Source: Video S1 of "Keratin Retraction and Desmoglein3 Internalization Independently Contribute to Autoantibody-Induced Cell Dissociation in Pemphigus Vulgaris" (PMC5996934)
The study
Pemphigus vulgaris is a blistering disease caused by autoantibodies against desmoglein 1 and desmoglein 3 (Dsg3), adhesion molecules of desmosomes, which are linked to keratin filaments inside the cell. The authors treat cultured human keratinocytes with patient antibodies and study the keratin network, Dsg3 and cell-cell adhesion.

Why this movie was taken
To follow keratin and Dsg3 together in the same living cells. HaCaT keratinocytes stably express cytokeratin 5-YFP (keratin filaments) and were transfected with mouse Dsg3-mCherry, so not every cell need carry it. They are incubated with PV1-IgG, an IgG fraction from a patient; the label reads "+ PV-IgG". Three panels, as read from the colours: left, keratin in grey; middle, Dsg3 in grey; right, merge with keratin green and Dsg3 red. Confocal z-stacks were taken every 2 min; the printed clock runs from 0 to 124 min (the caption says 120 min). Whether a projection or one plane is shown is not stated. No scale bar is visible.

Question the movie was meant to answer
Does the distribution of keratin or of Dsg3 change during antibody incubation, and if so, where and when?

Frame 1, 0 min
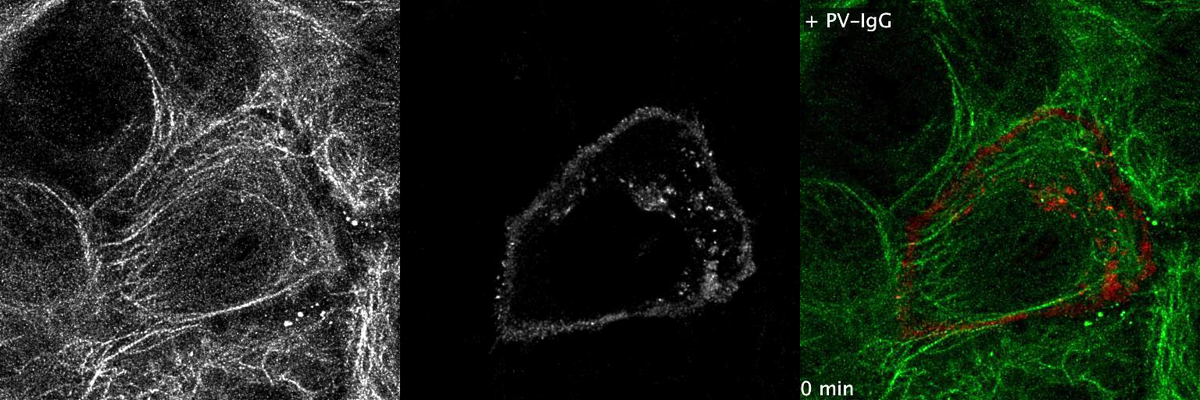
These are HaCaT keratinocytes in a closed sheet, held together by desmosomes. In a desmosome, Dsg3 binds cadherins on the neighbouring cell, and inside the cell plakoglobin, plakophilins and desmoplakin link it to keratin, so the filament networks of adjoining cells act as one load-bearing structure. Patient IgG binds Dsg3 from outside. The experiment asks whether this disturbs surface Dsg3, the keratin behind it, or both, and in what order.

At the start, the central cell and its neighbours all carry keratin 5-YFP, but only the central cell visibly expresses Dsg3-mCherry. The neighbours probably have unlabelled Dsg3 of their own, so the marker reports one cell's share of each contact. Its Dsg3 forms a nearly continuous, finely grained rim. Keratin bundles curve around the nucleus, reach the upper border, fan out to the left one and run alongside the lower one, but a strip along the right-hand border already holds only about half the cell's average keratin. That border is the weak baseline for judging retraction. Dsg3 also sits in clusters beside the nucleus and near one end of the cell, probably secretory or endocytic compartments filled by overexpression. Because they are present at 0 min, internal Dsg3 alone cannot be taken as an antibody effect. A few compact keratin dots lie just outside the labelled rim, apparently in neighbouring cells; they may be non-filamentous keratin particles, and they too are part of the baseline.

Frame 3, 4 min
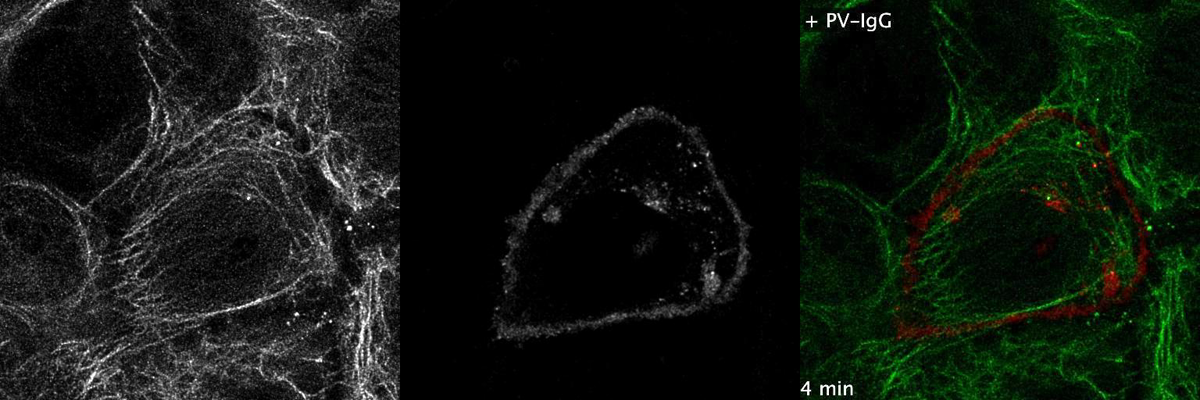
The central cell keeps a nearly continuous Dsg3 rim and a keratin network spanning its cytoplasm, so four minutes of PV-IgG has not visibly broken its contacts. The clearest change is inside: many scattered Dsg3 puncta near the cell's right-hand end thin out, while a compact cluster appears behind the opposite border and a fainter one over the nuclear region, both by 2 min and still there at 4 min. Vesicles can travel and coalesce this fast, but both clusters appear within one interval as keratin dots in the neighbours dim, so a small focus shift is a serious alternative. This is not yet evidence of antibody-driven uptake.

At the right-hand border, the keratin-poor strip between the central cell and its neighbours looks wider and clearer from 2 min, with the Dsg3 rim still lying there. That could be early keratin withdrawal from a border that retains Dsg3, but the rim has also drawn in slightly and focus may contribute. At the opposite border, keratin bundles still reach out toward the rim.

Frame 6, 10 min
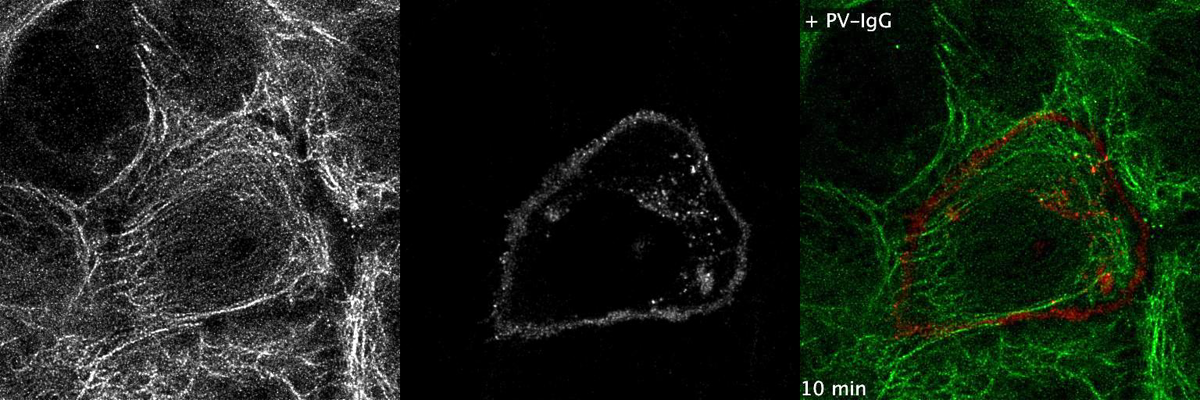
Ten minutes into PV-IgG, the central cell still keeps Dsg3 all along its border, while its internal Dsg3 pool is being rearranged. The compact cluster above the nucleus loosens by 8 min into a broader field of puncta reaching toward the right-hand border, and some of these are brighter at 10 min. This looks like vesicle traffic, but its direction cannot be read: the puncta could be endocytosed Dsg3, newly made Dsg3 on its way out, or vesicles entering focus. A thin Dsg3 strand runs inward from the right-hand rim in each frame from 4 to 10 min, fainter in the last, so it is a persisting membrane structure rather than a flicker. In other work, PV-IgG gathers Dsg3 into linear arrays standing perpendicular to the border, from which endocytic vesicles bud (PMC3907498). This strand has that orientation, but it is single and nothing is seen leaving it.

At that border, keratin remains set back from Dsg3 in every frame, so the gap is not flicker, though it does not clearly widen. Keratin at the opposite border still fans toward the rim, so any withdrawal is local and the network has not collapsed.

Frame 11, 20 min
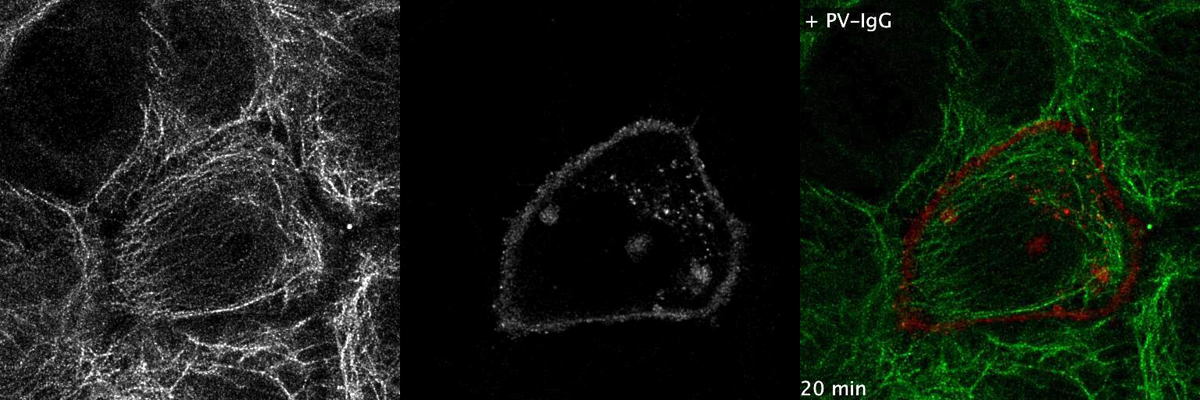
Between 10 and 20 min the central cell keeps its Dsg3 rim continuous and its keratin network joined up, so PV-IgG has not visibly dismantled either one. At the right-hand border keratin is still set back from Dsg3. The gap persists without clear widening, because the keratin edge and the rim move inward together by about 5% of the cell's radius there. As the outline draws in, fine Dsg3-carrying threads project outward, mostly from the upper right corner at 12-20 min; they are probably filopodia or membrane tethers left at contacts, so the cell still seems attached where it withdraws.

Inside the cell, the hazy Dsg3 field beside the nucleus resolves into separate, coarser puncta by 18–20 min, as vesicles that disperse or fuse would. No punctum can be traced back to the rim, so uptake remains unproven. Brighter clusters over the nucleus and behind the opposite border at 20 min appear together with a broader rim and dimmer keratin bundles at the lower border, which suggests a focus change rather than new Dsg3 accumulation.

Just outside the right-hand rim, several small keratin dots give way to one or two larger ones from 14 min. Keratin particles may be merging there, but the dots were present at 0 min and their number fluctuates.

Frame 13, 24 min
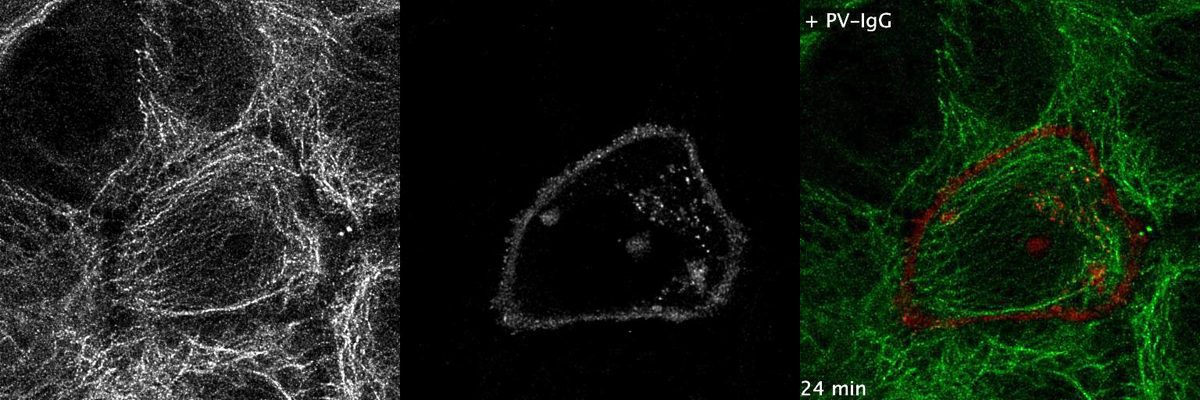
The central cell still holds both its Dsg3 rim and its keratin cage, so 24 min of PV-IgG has produced no new visible loss of either, but the cell section enclosed by the rim is shrinking. Its area falls by about 4% from 20 to 24 min, to about 10% below that at 10 min. Mild contraction or rounding up would do this, as would a slow change of optical plane. Keratin moves with the membrane, so it stays set back from the right-hand border without retreating further from it, and the thick bundle along the lower side stays intact.

The active part is the vesicle pool, whose Dsg3 puncta reshuffle between nucleus and right-hand border within each 2-min step, as trafficking endosomes or secretory carriers would. One punctum near the upper border coincides with a keratin dot in all three frames. It could be a Dsg3-keratin fragment from a desmosome, but chance overlap or autofluorescence would look alike.

The Dsg3 clusters over the nucleus and behind the left border hold their places, so they are stable structures, whatever focus adds to their brightness. The nuclear one overlies a keratin-poor spot, probably a compartment displacing filaments or lying in another plane.

Outside the right-hand rim, a second keratin dot brightens beside the first by 24 min, which weakens my earlier suggestion of merging particles.

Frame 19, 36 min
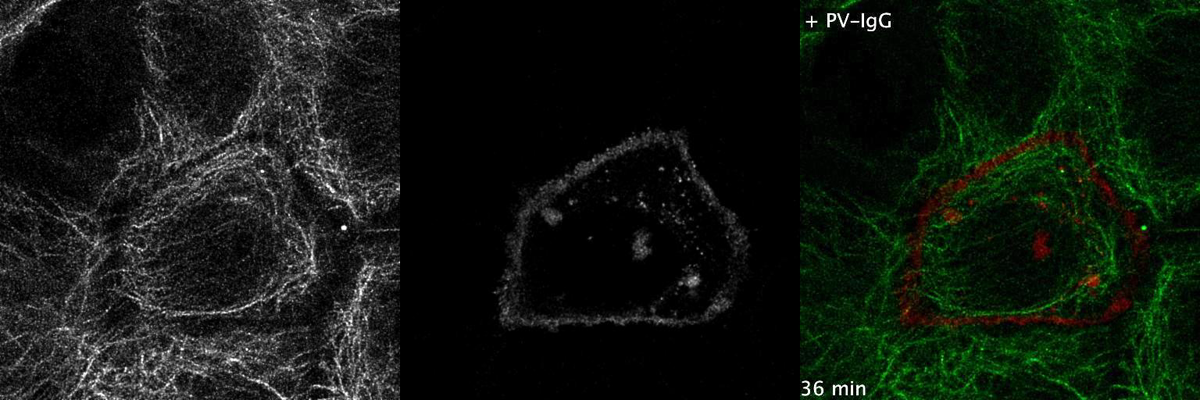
The central cell still keeps its Dsg3 rim closed, while keratin near the right-hand contacts is slowly being reorganised on both sides. Its own filaments there draw into a narrower, sparser array ending at a corner. In the lower right-hand neighbour, the loose filaments that reached toward the central cell thin into a compact edge bundle, most clearly from 30 min. This fits filaments losing peripheral anchorage and bundling, but ordinary keratin remodelling could do the same. Between the two right-hand neighbours, a straight, thin keratin thread becomes distinct at 28–30 min, pointing at the central cell; a fibre under tension along their shared border would look like this. Bundles dim widely at 36 min as the rim broadens, suggesting a focus shift, so only the gradual earlier part is convincing. The lower bundle remains intact.

Dsg3 puncta between nucleus and right-hand border become fewer and fainter from about 30 min, and the lower cluster compacts. Vesicles may be fusing, being degraded or leaving focus, so net uptake is not shown. The sudden enlargement of the nuclear cluster at 36 min is probably focal.

The two keratin dots alternate between one and two before appearing single from 32 min, so merging remains unproven.

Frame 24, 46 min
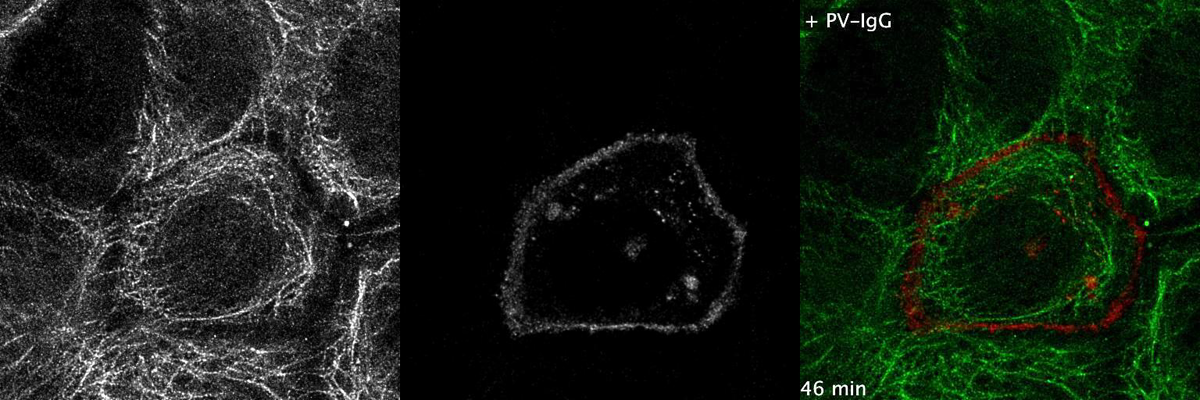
The central cell still keeps a closed Dsg3 rim, but its keratin looks increasingly like a cage around the nucleus. The fine filaments crossing the nucleus fade from about 40 min, leaving a clearer oval by 46 min, while a dense, short-stranded mesh stands out at its left edge. Filaments losing peripheral anchorage could gather this way, but the nuclear Dsg3 cluster shrinks by 40 min and the rim sharpens, so a plane now cutting through the nucleus could explain much of it. The lower bundle persists.

At the right-hand border membrane and keratin part company. The Dsg3 rim advances outward again while the keratin edge stays where it was, so the keratin-poor strip inside the rim becomes nearly twice as wide by 44 min as it was around 28 min. Membrane that moves without drawing filaments after it is probably poorly coupled to them. The border also changes shape: from 42 min its rounded bulge narrows to a point facing the junction between the two right-hand neighbours. This may reflect tension concentrated on a remaining contact, though focus may contribute to both changes. Dsg3 puncta keep reshuffling without a visible route from the rim. A second keratin dot returns at 44 min, further weakening the merging idea.

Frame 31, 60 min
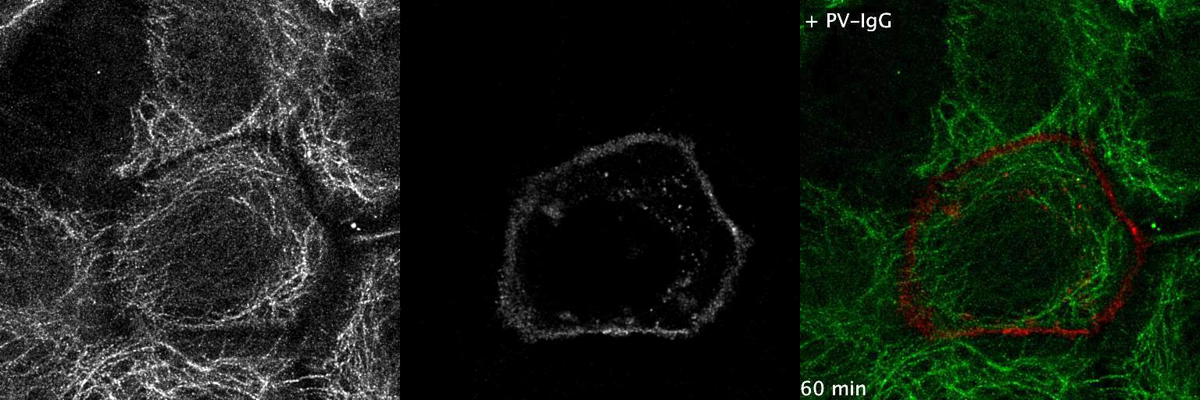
A narrow keratin-poor cleft now separates the central cell's network from that of its upper neighbour, with the Dsg3 rim lying in it. Keratin at the rim dips from about 50 min to roughly a quarter below the cell's average at 60 min, yet the central cell's bundles still lie dense just behind it, so the two networks are parting at a sharp line rather than the cell's keratin withdrawing from this border. On the far side, the upper neighbour's filaments, which tapered toward the left-hand junction, end from 52 min in a blunt, looped mesh that persists. Loss of filament anchorage at desmosomes could produce this, but there is no untreated control here. Separation is uneven: at the left border, keratin strands still reach across the gaps toward the neighbour, some bowed into arcs at 56–58 min. Below, the neighbour's filaments gather into coarser, wavy bundles.

On the right, the neighbours' keratin recedes from the contact, so the gap outside the Dsg3 rim widens, and Dsg3 brightens next to the pointed corner, reaching about twice the typical rim level at 54 min. A contact under tension could gather Dsg3 there.

The nuclear Dsg3 cluster fades by 50 min, and the lower cluster breaks up only by 60 min, through dispersal or focus. Fine filaments partly refill the nuclear oval by 60 min as the lower bundle thins, so my earlier keratin "cage" was probably largely focal.

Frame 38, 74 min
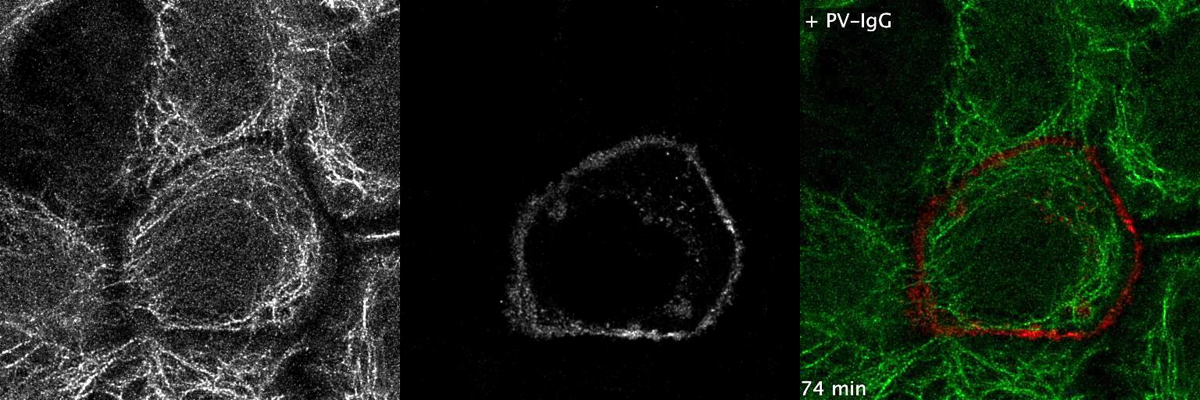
Dsg3 becomes unevenly spread around the central cell's rim. The lower border brightens from about 1.2 times the typical rim level at 62 min to about 1.7 times at 74, while the upper left rim dims to about two-thirds of it. Antibody cross-linking can cluster surface Dsg3 (PMC3513318), but a membrane that turns upright below and tilts at the upper left would shift brightness in the same direction. The rim stays closed, though it is grainier on the right and at the lower left corner by 72–74 min.

The border with the right-hand neighbours rounds up, as if a focused pull there had eased. The Dsg3 point facing their junction is sharp until 64 min, blunt by 68 and a smooth curve from 70. A strained contact may have let go, but lower contractility or a focus change could look similar, and no tear is visible.

The upper keratin-poor cleft is not empty: short keratin strands cross it like ladder rungs, clearest at 62 and 72–74 min. They probably run to surviving desmosomes, so the networks have parted between anchor points rather than detached everywhere. Similar strands span the clearer left-hand gap.

The lower bundle is sharp again at 74 min, so its thinning at 60 min was probably focal. Dsg3 puncta keep reshuffling without a traceable path from the rim.

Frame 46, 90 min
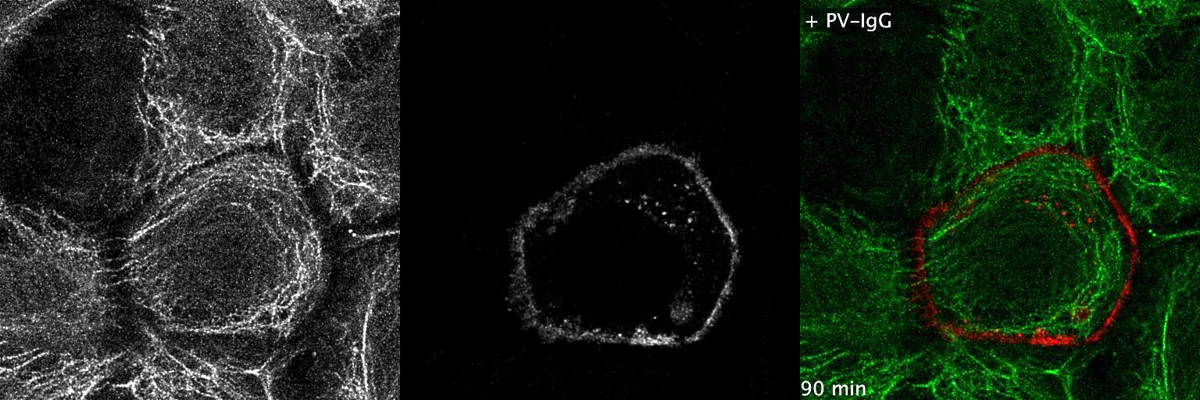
The central cell and its left neighbour now appear connected mainly at discrete keratin anchor points. Several fine strands bridge their gap at 76 min; by 90 min three or four taut, nearly parallel ones remain clear in its upper half, while the lower half looks largely keratin-free from about 82 min. Surviving desmosomes under tension would produce this pattern, with filaments withdrawn or unanchored between them. The strand count flickers, so I cannot say that individual links broke. Dsg3 still lines this border, including its keratin-poor part.

Along the lower border, Dsg3 gathers from a long bright stretch into a shorter, thicker patch by 90 min, with small puncta just inside from about 80 min. Antibody-driven clustering could do this, perhaps with local uptake, but no punctum is seen leaving the membrane and the stretch was already bright at 74 min. The graininess I noted at the lower left corner fades by 80 min, so it was not lasting clustering. Puncta near the nucleus keep reshuffling.

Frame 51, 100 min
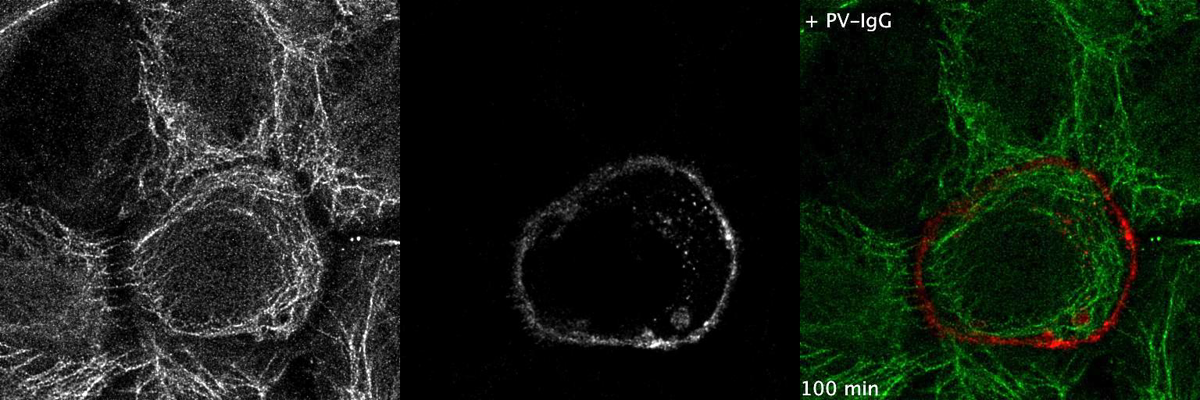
The central cell is rounding while its keratin stays tied to neighbours at a few points. Its Dsg3 outline, still angular at 90 min, becomes a smoother oval by 98–100 min, as a cell would when anchors holding its corners weaken; changed contractility or focal plane could do the same. At the upper right corner, keratin bundles converge on one spot from 98 min, and by 100 min a strand crosses the otherwise keratin-poor cleft, probably marking a surviving desmosome. At the left border the bridging strands look shorter and less continuous, although their visibility still flickers.

Dsg3 remains along the whole border but more unevenly. The lower patch reshapes into clumps without losing strength: that stretch stays about 1.7 times brighter than the typical rim, as it has since about 70 min, so this enrichment is lasting. A second bright spot on the right-hand rim climbs from about 1.8 to 2.8 times that level between 90 and 100 min. Clustering fits both, as polyclonal PV-IgG is known to cause (PMC3513318), though membrane folding or tilt would also concentrate the signal. The lower internal cluster now looks like a rounded compartment. Dsg3 puncta shift toward the right-hand side of the cytoplasm, again without a visible origin at the rim.

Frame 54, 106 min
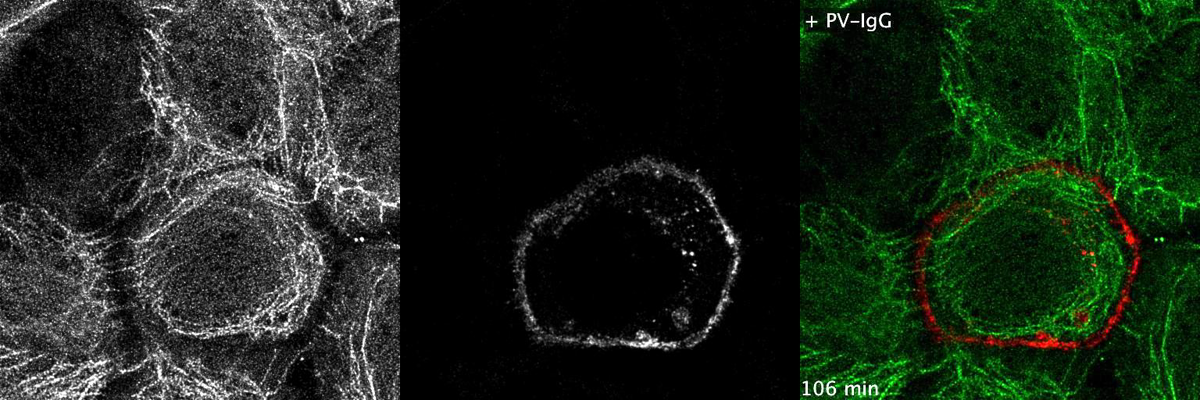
The central cell stays mechanically coupled to its neighbours at a few points, and its shape now shows it: the border becomes angular again by 104–106 min, with a corner at the bright Dsg3 spot on the right-hand rim. The rounding I described at 100 min was therefore transient or focal, not progressive loss of anchorage. That Dsg3 spot persists through every frame, so local clustering is more credible; it may mark a contact still under tension.

At the upper right corner, a keratin strand of the central cell meets a neighbour's bundle in the keratin-poor cleft. The link is unclear at 104 min but sharp at 106, so it probably survived and only left focus, as a desmosome anchoring filaments from both cells would. Elsewhere keratin remains set back from Dsg3.

Beside the nucleus, the fine Dsg3 puncta give way to a few brighter ones from 102 min, suggesting vesicle fusion, though their origin remains untraced.

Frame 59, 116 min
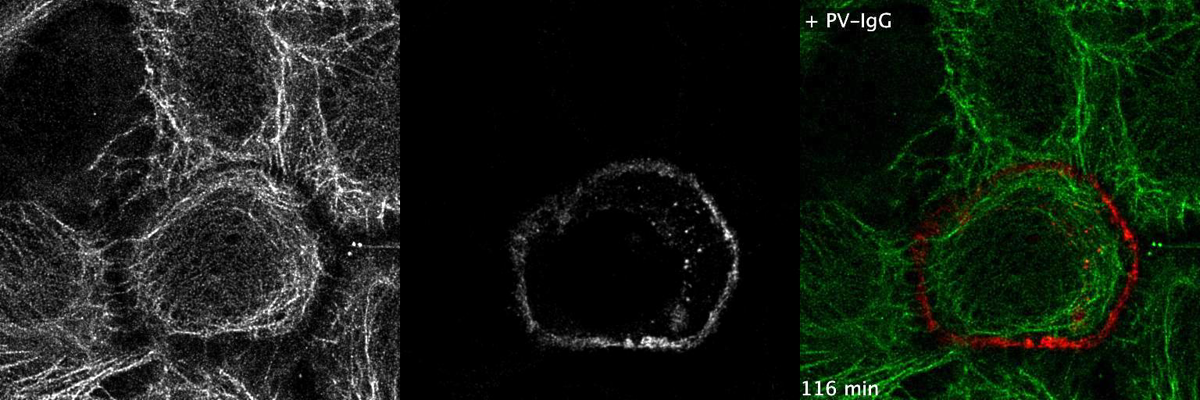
Keratin in the upper neighbour is held in fewer, thicker bundles that still point at the central cell. A dense bundle along its right side ends in several short, parallel prongs at the cleft, hinted at by 106–108 min and clearest from 112, while the mesh between bundles thins by 116. Surviving desmosomes that hold a few filament ends under tension would give this pattern, though a focal shift may exaggerate the thinning. The corner strand is unclear at 110 min, returns at 112–114 and is faint again at 116, so its latest fading does not prove rupture. Bridging strands at the left border persist.

Dsg3 still encloses the central cell, and both of its bright regions last. The spot on the right-hand rim is about as strong at 114 min as at 108 and softens at 116 with the corner, still nearly twice the typical rim level. Along the lower border Dsg3 separates into a row of clumps whose combined brightness does not fall. The upper left rim stays dim and grows broader and hazier, perhaps because the membrane tilts. Behind the lower border keratin thins, so Dsg3 is concentrated there just as filaments near it become sparse. Outside the right-hand rim, three keratin dots are now visible, which argues against merging.

